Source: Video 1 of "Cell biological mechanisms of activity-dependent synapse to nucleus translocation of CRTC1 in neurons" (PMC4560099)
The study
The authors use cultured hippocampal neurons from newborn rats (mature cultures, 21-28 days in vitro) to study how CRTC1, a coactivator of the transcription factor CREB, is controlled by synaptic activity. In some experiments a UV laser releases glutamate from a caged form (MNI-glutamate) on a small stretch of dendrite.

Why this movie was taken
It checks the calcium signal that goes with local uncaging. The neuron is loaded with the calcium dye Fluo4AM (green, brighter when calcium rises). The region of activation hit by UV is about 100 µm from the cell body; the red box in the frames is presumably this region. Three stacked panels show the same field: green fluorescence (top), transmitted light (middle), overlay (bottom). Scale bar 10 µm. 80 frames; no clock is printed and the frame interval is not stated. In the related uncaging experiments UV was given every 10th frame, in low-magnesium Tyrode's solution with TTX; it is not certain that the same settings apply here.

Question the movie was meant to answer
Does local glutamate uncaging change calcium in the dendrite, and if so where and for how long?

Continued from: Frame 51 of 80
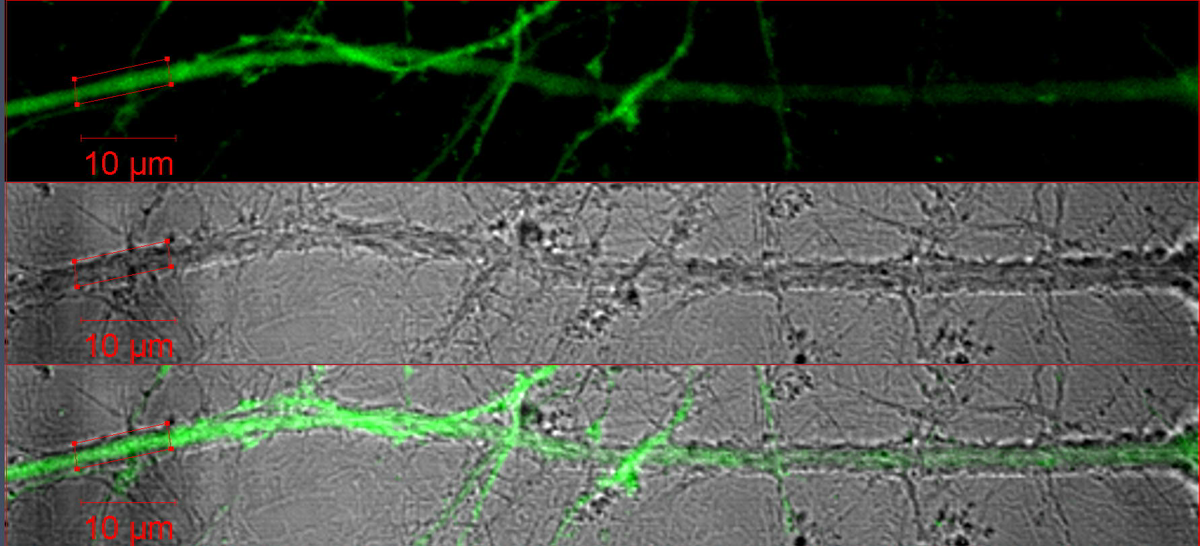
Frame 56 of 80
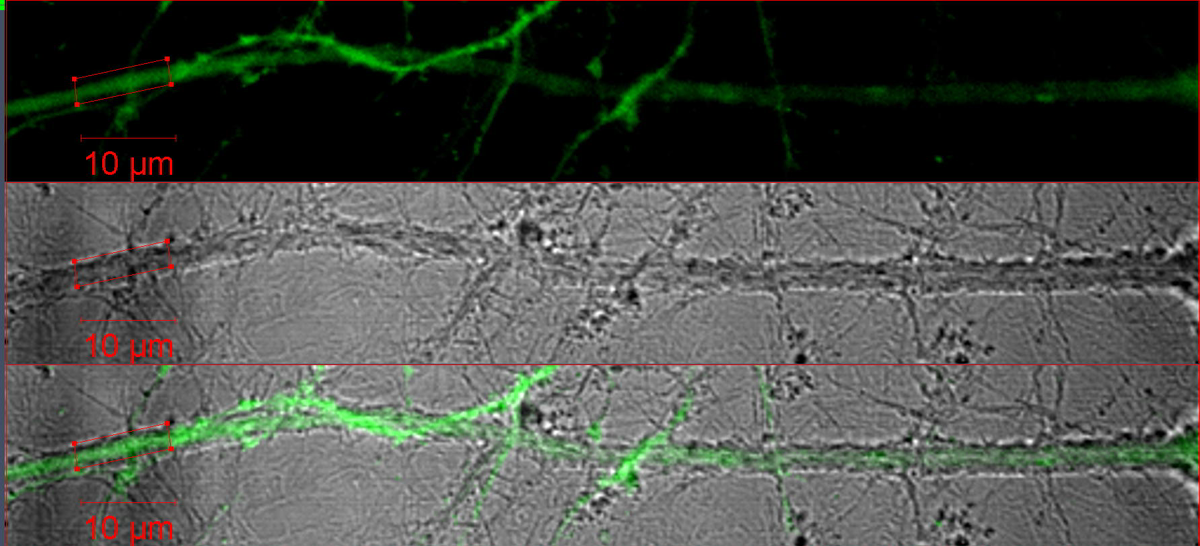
The dendrite partly cleared its ninth calcium load and is at the low point of its cycle. The corner mark is back at frame 56 while calcium is still low, so a tenth rise should follow at frame 57.

Removal was again uneven across the field. The dimmer crossing process and the main shaft both began to fall at frame 52, but the process lost about four-fifths of its signal by frame 56, the shaft near it less than half, and the boxed stretch only about 29%. The process is thin, so a higher surface-to-volume ratio may speed its clearance, and its low resting signal exaggerates the contrast.

The boxed stretch stays brighter than the shaft near the paired neurites, although at frame 1 the box was among the faintest parts. Its low point has also crept up since the second cycle. Residual calcium is therefore probably greatest near the glutamate source, unless UV has altered the dye there. The somatic-side shaft shows no delayed rise.

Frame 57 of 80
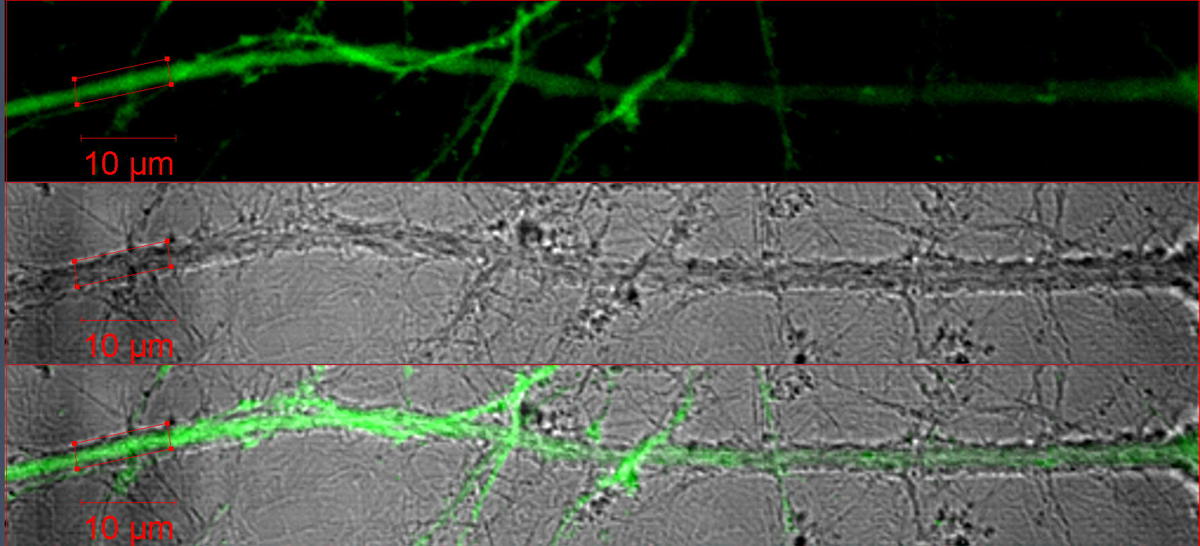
The dendrite took on its tenth calcium load at frame 57, as the corner mark at frame 56 predicted. Every mark has been followed by a rise one frame later, so the drive is almost certainly external. Fluo4 rose in the boxed stretch and strongly in the shaft as far as the paired neurites, with only a small rise on the somatic side. The step in the box is still little more than half that at frame 15, while the shaft some 40 µm away responds fully.

The dimmer crossing process refilled along its whole visible length on both sides of the shaft, again with an unchanged transmitted-light outline.

The spiny neurite along the distal shaft was already bright at frame 56 and showed no clear rise near the box, although the shaft touching it did. It was dark at frame 1 and filled with the first pulse, so it is not simply a heavily loaded process without glutamate-driven entry. It probably holds near-maximal calcium, or dye that no longer responds, after that first large load. Its spines suggest a dendrite rather than an axon.

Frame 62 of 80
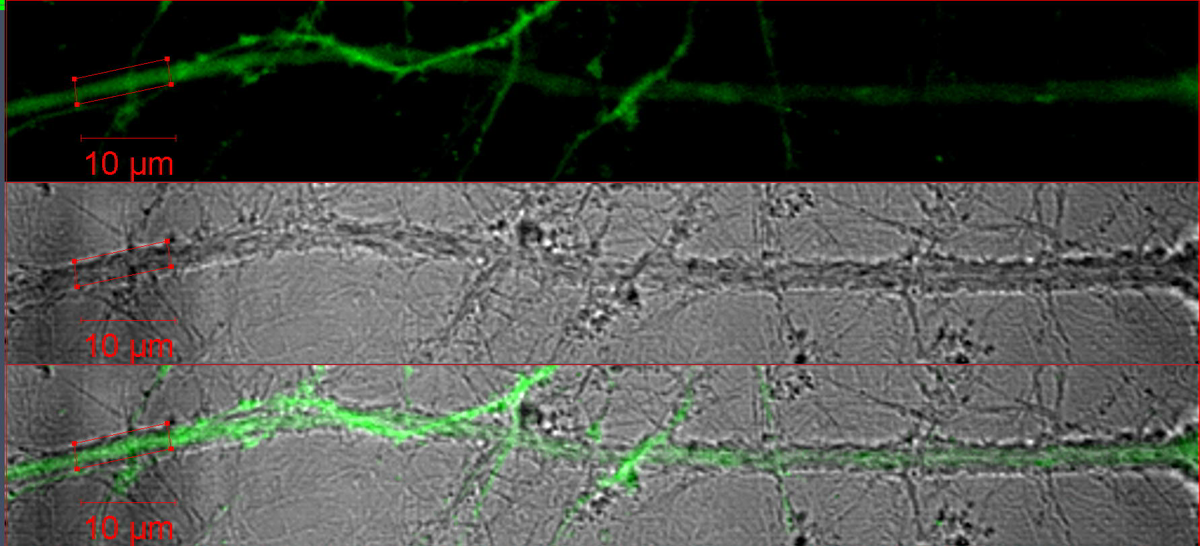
The dendrite partly cleared its tenth calcium load and is again at the low point of its cycle. The UV cue is back at frame 62, six frames after the last, so an eleventh rise should follow at frame 63. Fluo4 in the distal shaft fell gradually at each frame from 58 to 62. The boxed stretch lost only about 29% of its peak, as in the previous cycle, so clearance near the uncaging site remains much slower than early on.

The dimmer crossing process again lost the largest fraction at each frame and had almost gone by frames 60 to 61, which supports faster removal or a lower resting signal there. Its neighbour faded at about the shaft's pace right up to frame 62, so it too carries a real pulse-driven load.

The spiny neurite along the distal shaft stayed bright near the box while the shaft beneath it darkened, so the shaft's fall reflects calcium rather than a change in illumination. The somatic-side shaft again showed no delayed rise.

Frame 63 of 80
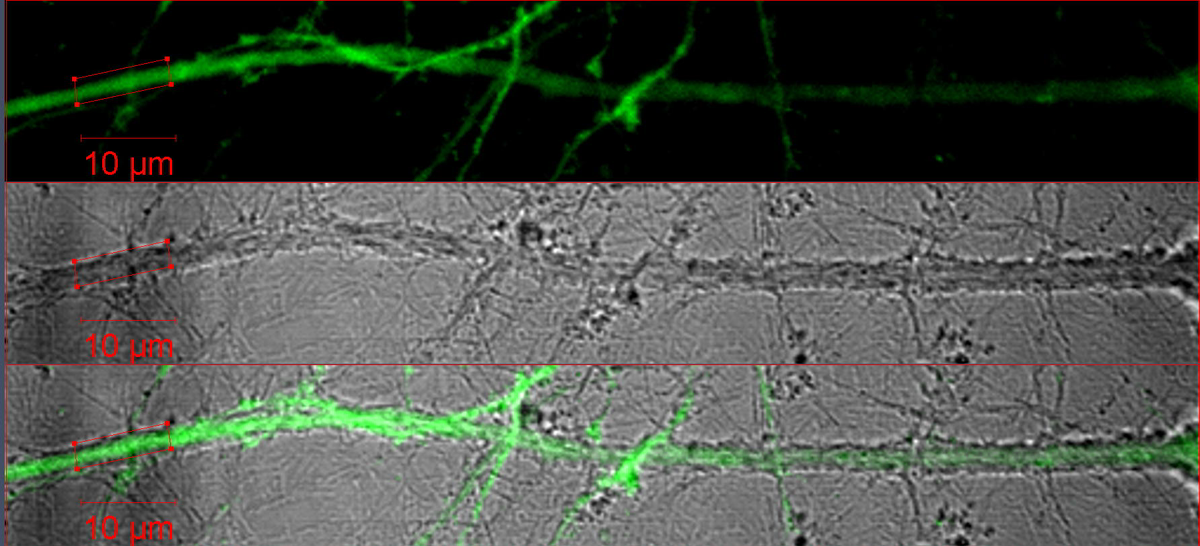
The dendrite took on its eleventh calcium load at frame 63, one frame after the corner mark, as in every cycle so far. Fluo4 rose together in the boxed stretch, in the shaft just past the paired neurites, and in the dimmer crossing process, which went from almost nothing to filled along its visible length. Its neighbour rose by about 70% and the next neurite toward the soma by about a third, while the somatic-side shaft gained about 15%. Glutamate receptors and calcium channels therefore still respond, with the same spatial decline, although the boxed stretch now steps up only half as far as at frame 15.

The clump of fine processes touching the edge of the box dimmed by roughly a tenth in the same frame as the shaft beside it brightened. The opposite changes rule out a general illumination shift. Because the dimming is strongest right beside the box, stray UV bleaching part of the dye is a likely cause; a brief fall in calcium is possible.

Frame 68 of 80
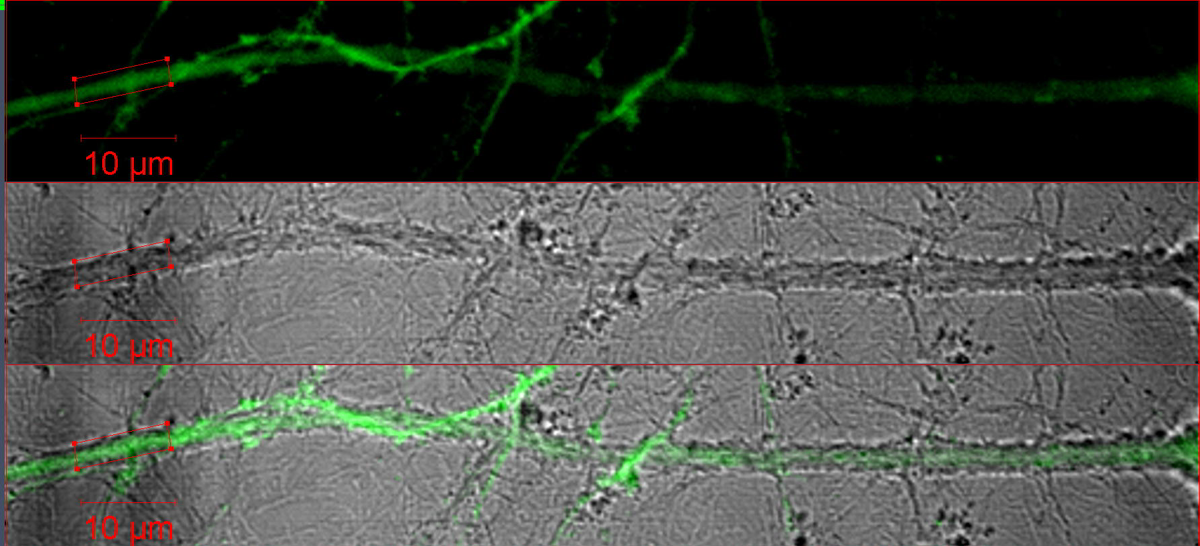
The dendrite partly cleared its eleventh calcium load and is back at its low point. Fluo4 in the shaft fell by a similar amount at every frame from 64 to 68. The boxed stretch lost only about a quarter of its peak, the slowest clearance so far, while the shaft some 40 µm toward the soma still lost more than 40%. The UV cue is back at frame 68, while calcium is still low, so a twelfth rise should follow at frame 69.

The dimmer crossing process again fell proportionally fastest and had almost gone by frames 66 to 67, while its neighbour faded gradually but stayed visible. This repeatable difference favours a lasting property of membrane, buffering or clearance over chance.

The clump of fine processes beside the box regained part of the signal it lost at frame 63, as bleached dye exchanging with fresh dye from nearby would do. The somatic-side shaft declined from its small peak with no delayed rise, so most of the load is cleared where it entered.

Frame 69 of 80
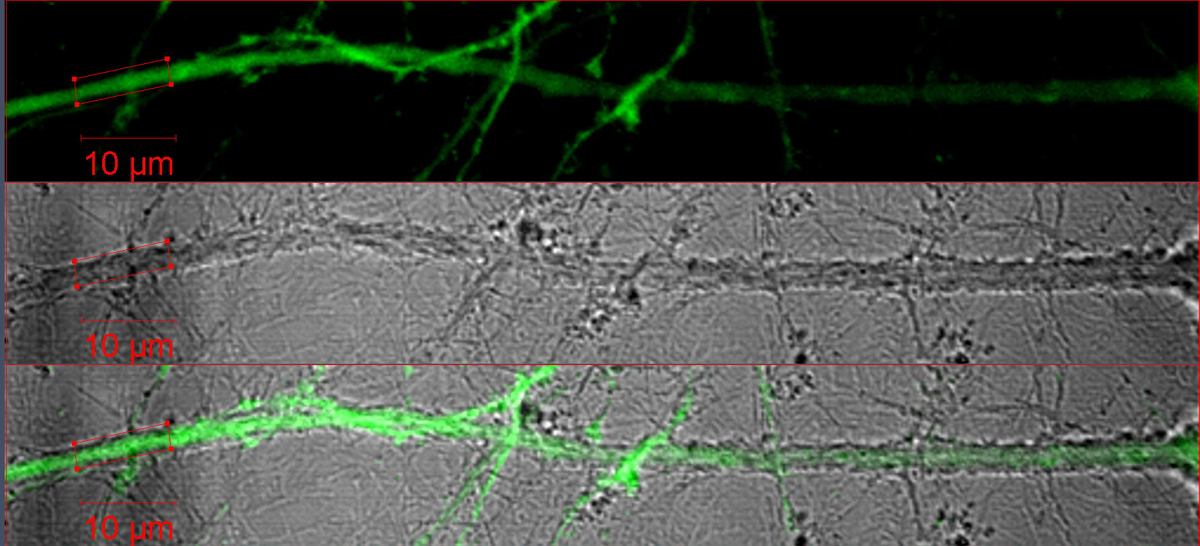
The dendrite took on its twelfth calcium load at frame 69, one frame after the corner mark and exactly on the six-frame rhythm. Calcium entry still works after eleven earlier loads, but no longer equally everywhere. In the boxed stretch the step up is only about 40% of that at frame 15, starting from a higher level and peaking about 14% lower. In the shaft some 40 µm toward the soma the step is undiminished. Desensitization, depletion of caged glutamate, UV bleaching or lingering calcium near the source could each explain this.

Fluo4 also rose in the shaft past the paired neurites, fading near the next crossing neurite. The dimmer crossing process went from nearly invisible to evenly filled, and its neighbour brightened from a higher resting level.

The fine processes beside the box dimmed slightly as the shaft filled, as at frame 63, so the dip is pulse-linked. The somatic-side shaft rose by about a fifth at most, so calcium entry remains concentrated in the distal dendrite and its neighbours.

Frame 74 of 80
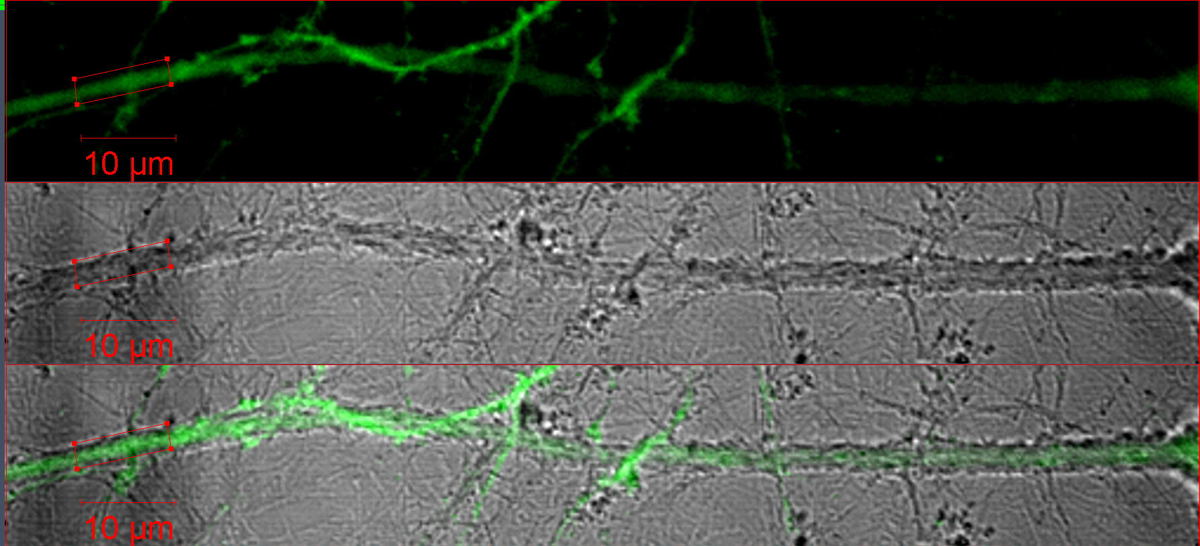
The dendrite partly cleared its twelfth calcium load and is back at its low point, with removal again outpacing entry. Fluo4 in the distal shaft declined steadily from frame 70 to 74. The boxed stretch lost only about a quarter of its peak, half the fraction it cleared in the early cycles, whereas the shaft some 40 µm toward the soma cleared at its earlier rate. Pumps and exchangers may therefore be overwhelmed locally, although altered dye remains possible. The UV cue is back at frame 74 while calcium is low, so a thirteenth rise should follow at frame 75.

The dimmer crossing process had almost gone by frame 73, while its neighbour thinned to a dimmer but persistent trace. The boxed shaft remains brighter than the shaft near the paired neurites, so calcium left between pulses is probably concentrated near the uncaging site.

The somatic-side shaft showed no delayed wave after its small, immediate rise. A strong message to the nucleus would therefore probably need a carrier other than this weak calcium signal. CRTC1, which other work moves from synapse to nucleus with activity (cited in PMC8662305), is a candidate, though this movie does not show it.

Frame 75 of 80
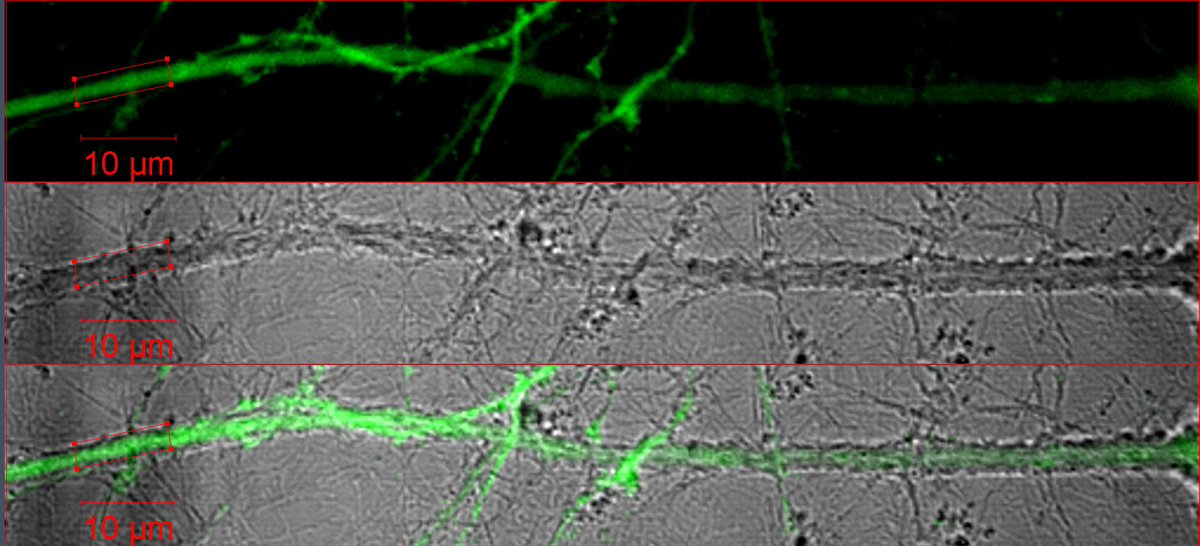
The dendrite took on its thirteenth calcium load at frame 75, directly after the corner mark, so the externally timed drive still produces calcium entry. Fluo4 rose in the boxed stretch and along the shaft past the paired neurites, with a small simultaneous rise of about 15% on the somatic side. The response has kept its reach and rhythm, with no sign that repetition recruits membrane nearer the soma. In the box, however, the step is only about 40% of that at frame 15.

The dimmer crossing process went from a few faint specks to filled along its visible length, on both sides of the shaft and with no obvious front. Unless the frame interval is long, this favours entry through channels along the process, driven by glutamate or depolarization reaching it, over calcium diffusing along it.

The fine processes touching the box again dimmed as the shaft filled. The dip is clear beside the box and scarcely seen about 8 µm away along the spiny neurite, which makes local UV bleaching the likelier cause, though a fall in calcium is not excluded.

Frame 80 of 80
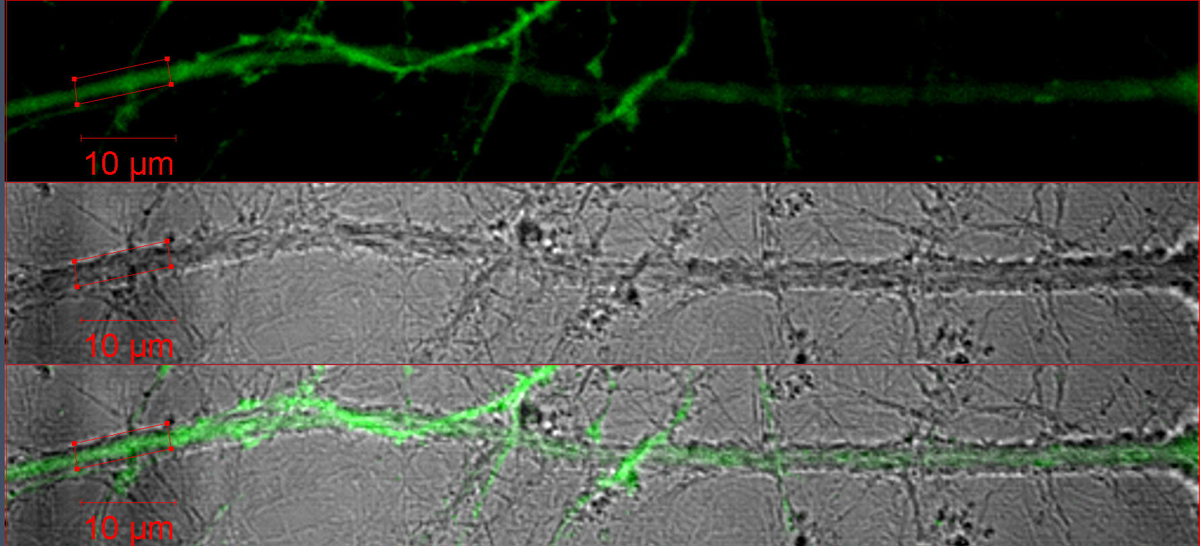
The dendrite partly cleared its thirteenth calcium load and ends the movie at a low point, with removal outpacing entry. Fluo4 in the distal shaft fell steadily from frame 76 to 80, the box losing about a quarter of its peak. No corner mark appears at frame 80, where the rhythm would put it, so the pulses may have ended. The dimmer crossing process shrank to a few specks while its transmitted-light outline stayed in place, and its neighbour faded but remained visible.

The movie's answer is that each pulse raises calcium within one frame interval, strongly in the boxed stretch and roughly 40 µm of shaft toward the soma, and weakly all the way to the somatic end. The signal then declines gradually until the next pulse without returning to rest; its duration in seconds is unknown. The somatic-side rises were small, about 15% at 70-90 µm and 7% near the soma after the first pulse, so a CRTC1 signal would probably start from local calcium. Without receptor blockers or a UV-only control here, NMDA receptor and calcium channel entry remains an inference.

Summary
This distal dendrite turned each apparent uncaging pulse into a fast calcium load that weakened steeply toward the cell body. Fluo4 was at rest at frames 1 and 2, rose within one frame interval at frame 3, then again every six frames to frame 75: thirteen loads. A corner mark, very probably the UV cue, came one frame before every rise. Glutamate most likely opened AMPA and NMDA receptors, and depolarization probably opened calcium channels along the shaft, which brightened together with several crossing neurites without a visible moving front.

Each load began to fall in the next frame and declined gradually until the next pulse, as pumps, exchangers and buffers removed calcium. It never returned to the frame 1 level. Near the uncaging site the cycle changed: the boxed stretch lost about half of its peak between early pulses but only a quarter between late ones, its low points rose, its peaks fell by about a fifth, and its steps shrank to about 40% of the largest one after the first pulse. Some 40 µm toward the soma, steps and clearance held up.

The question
Largely answered in space, partly in time. Dendritic calcium rose repeatedly in the boxed stretch, in the shaft distal to it and strongly for about 40 µm toward the soma (compare frame 1 with frames 3, 27 and 63). Nearby neurites also responded, so the effect was not confined to the box or, probably, to one cell. The somatic-side shaft was not silent. At 70-90 µm it rose by about half with the first pulse and by roughly 15% with later ones, and near the soma by about 10% and then 7%, in the same frame as the distal rise and with no delayed wave. Each transient outlasted the five frames before the next pulse, above a raised level still present at frame 80; seconds are unknown. The marks and even timing support uncaging, but without UV-only or receptor-blocker controls glutamate is not proven as the cause.

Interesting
The first pulse switches the distal dendrite to a lasting raised level, and clearance then slows only near the box. Calcium may persist where extrusion is overloaded, which might keep calcineurin active between pulses, or UV may alter dye or membrane. The local slowing is clear, its cause uncertain. Test with a ratiometric indicator, UV without caged glutamate, and a long recovery after a single pulse.

A thin spiny neurite along the distal shaft was dark at rest, became the brightest structure at frame 3, and near the box then stayed bright with almost no further cycles. It may hold calcium that saturates the dye, or its dye may no longer respond. Fine processes touching the box dim slightly at each pulse after the first, probably from UV bleaching. Test with a low-affinity indicator and a UV-insensitive marker dye.

Of two neurites crossing about 35 µm from the box, the dimmer loses its signal much faster than the shaft, its neighbour at about the shaft's pace. The dimmer one continues beyond the shaft, so it is probably a separate process with different extrusion or buffering, although its low resting signal exaggerates the contrast. Test by filling single cells, imaging faster and blocking sodium-calcium exchange.

